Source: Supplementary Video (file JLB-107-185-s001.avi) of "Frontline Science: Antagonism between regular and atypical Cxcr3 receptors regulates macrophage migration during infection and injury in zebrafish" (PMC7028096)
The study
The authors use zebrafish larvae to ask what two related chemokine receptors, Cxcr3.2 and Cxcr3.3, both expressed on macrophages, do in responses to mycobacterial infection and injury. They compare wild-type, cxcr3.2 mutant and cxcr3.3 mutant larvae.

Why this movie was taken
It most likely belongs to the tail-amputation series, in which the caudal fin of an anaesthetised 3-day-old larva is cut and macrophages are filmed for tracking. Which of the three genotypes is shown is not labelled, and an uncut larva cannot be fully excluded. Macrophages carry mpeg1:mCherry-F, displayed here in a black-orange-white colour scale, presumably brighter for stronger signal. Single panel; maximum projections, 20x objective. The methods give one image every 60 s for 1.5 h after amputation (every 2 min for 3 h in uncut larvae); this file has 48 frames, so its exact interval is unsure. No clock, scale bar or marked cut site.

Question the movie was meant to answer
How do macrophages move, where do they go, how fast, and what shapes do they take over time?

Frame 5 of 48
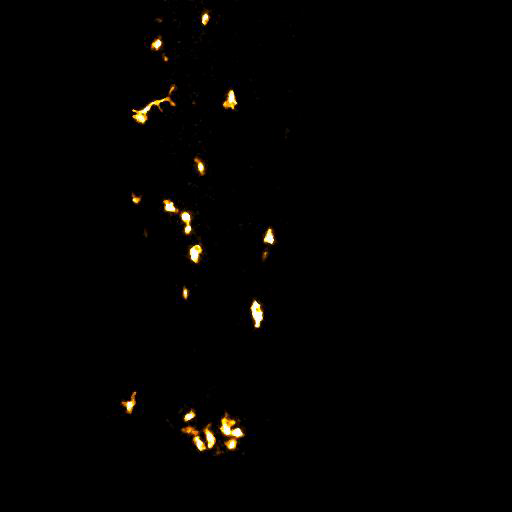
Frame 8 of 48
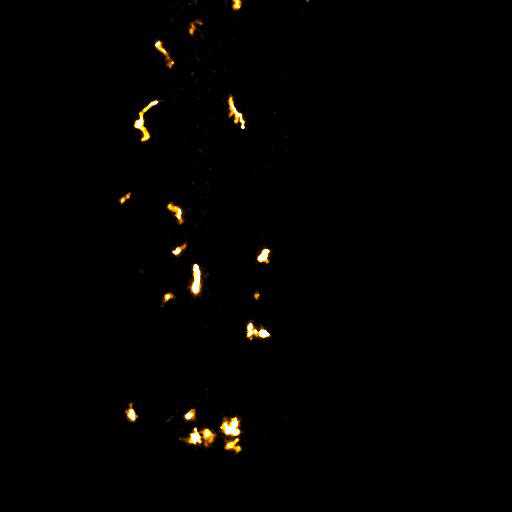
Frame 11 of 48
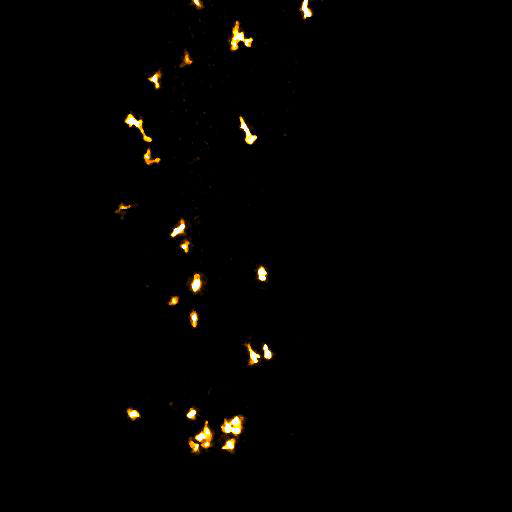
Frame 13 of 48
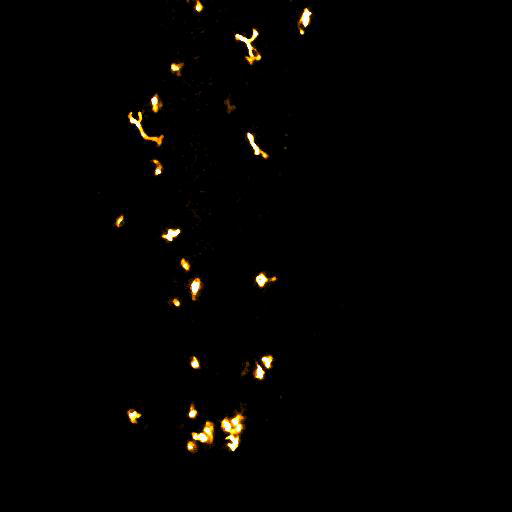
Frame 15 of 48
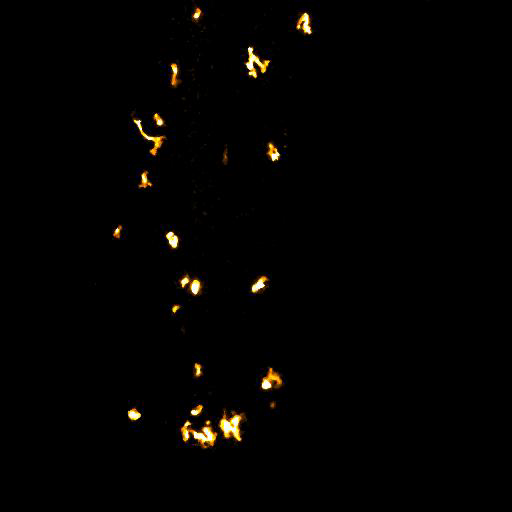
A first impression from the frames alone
Later macrophages stall at a level that earlier macrophages crossed freely. Frames show the opposite-flank pair passing this level at travelling pace around frames 5-8, and the lead mid-tail cell passing it around frames 11-13. Two later cells, one per flank, slow progressively from about frame 13 and barely advance after about frame 25. A sparsely occupied gap remains between them and the group, while cells farther back on the opposite flank keep advancing at a fairly steady pace. Early passage weakens the fixed anatomical boundary suggested in the summary. Inference: the stop depends on time as well as place, as if the cue faded, was consumed by cells ahead, or was replaced by a local retention signal. Cxcr3.3 has been proposed to act as a scavenging receptor, so cue consumption is worth testing, but genotype is unknown.

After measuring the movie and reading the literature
Some macrophages pause short of the wound
In one cut fish tail, early macrophages passed a level at which two later ones were held for many frames, but too few cells were seen, with too many exceptions, to say that the way closed with time.

The claim that a level closed to macrophages with time is not established. Of three bodies that crossed early none was held; of three later ones two were (p=0.40). One larva cannot decide it, and genotype, depth and the cue itself cannot be tested in this movie.

After a tail cut, macrophages travel down both flanks and gather near the end. Two halts are plain. The right-flank cell moves steadily, then stays at y 313-320 from frame 22 to 42; the left one stays at 313-322 from frame 27. The opposite-flank pair had crossed that level at frames 4-8 and gone on at about 7 px/frame.

Some measurements favour the first reader. Held windows at y 290-340 rise from 0.12 to 0.60, then 0.32, while farther back they stay at 0.08-0.11, and none occurs in the gap. Forward speed near the level falls from 4.4 to 1.2 px/frame. Place therefore seems to matter in this movie, although one held cell contributes many windows and the per-track comparison is not significant (p=0.14).

Others speak against simple timing. The left staller is no late arrival: it is already almost stationary at frames 8-15, and the mid-tail passer emerges from beneath it at frame 11. A small left cell crawls at y 295-308 while the pair passes. Another left cell moves on late, from y 333 to 385 between frames 36 and 48, reaching the early travelling speed, and the right staller restarts after frame 42. Cells farther back still advance at 3.3 px/frame at the end, which an exhausted cue would not obviously allow; that step is inference.

The other two movies each contain a cell that pauses and restarts, but holds there are not confined to one level. The favoured account is a leaky holding zone releasing cells one by one. Its cause is untested. It may lie where flank tissue ends, as insets in the paper's figures suggest.

The paper's Figs 5F and 9 show a row of macrophages at the cut, a sparser zone and cells behind, without comment; it reports average speed and displacement only. In a similar assay most distant macrophages failed to reach the wound while filmed (PMC7917198). What remains new is a shared holding level, seen in one larva. Cxcr3.3 scavenging is neither supported nor excluded.

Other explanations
Individual stop-and-go pausing with no special place or time: 0.25. For: pauses with restart in both other movies. Against: here, holds are rare farther back (0.08-0.11 of windows). Passage truly closing with time (cue fading, consumption by leaders, or retention): 0.15. For: 0 of 3 early held against 2 of 3 later; band speed falls 4.4 to 1.2. Against: p=0.40; a cell starts out late at 7 px/frame; the right staller restarts; followers farther back still advance at 3.3 px/frame. Cue consumption alone: at most 0.05, wholly untested. Cell differences or crowding: 0.10. For: a clump grows at y about 270 on the left. Against: the right staller is alone. Artefact: under 0.05; other cells move normally in the same frames.

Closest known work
Nearest: PMC7917198 (opened): same wound type and age; most macrophages starting over 200 um away do not reach the wound during filming. Same: falling short. Left as new: a shared holding level with individual release, in one larva. PMC6413720 (opened): peripheral and blood-forming-tissue macrophages differ in recruitment to the cut tail; no holding level in passages read. PMC4794234 (opened): leaders deplete attractant, followers undirected; followers here advance. PMC13061319 (opened): macrophages deplete C5a in vitro. PMC3338515 (opened): static field inferred from neutrophils. PMC7028096: source, opened. PMC9225946: abstract only, deceleration in a search phase.

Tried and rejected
My first reading, pausing unrelated to place, was lowered after the hold test. Early counterexample weakened: the small left cell crawls rather than stops. Late-crosser track started at f36 jumped to the left staller (ends y 321), so the f39 track and stills are used. Division as origin of the mid-tail passer: not separable from two overlapping cells. Phase-correlation drift test invalid, locked to cells; level faint texture in kymographs argues against large drift. Genotype: unassigned.

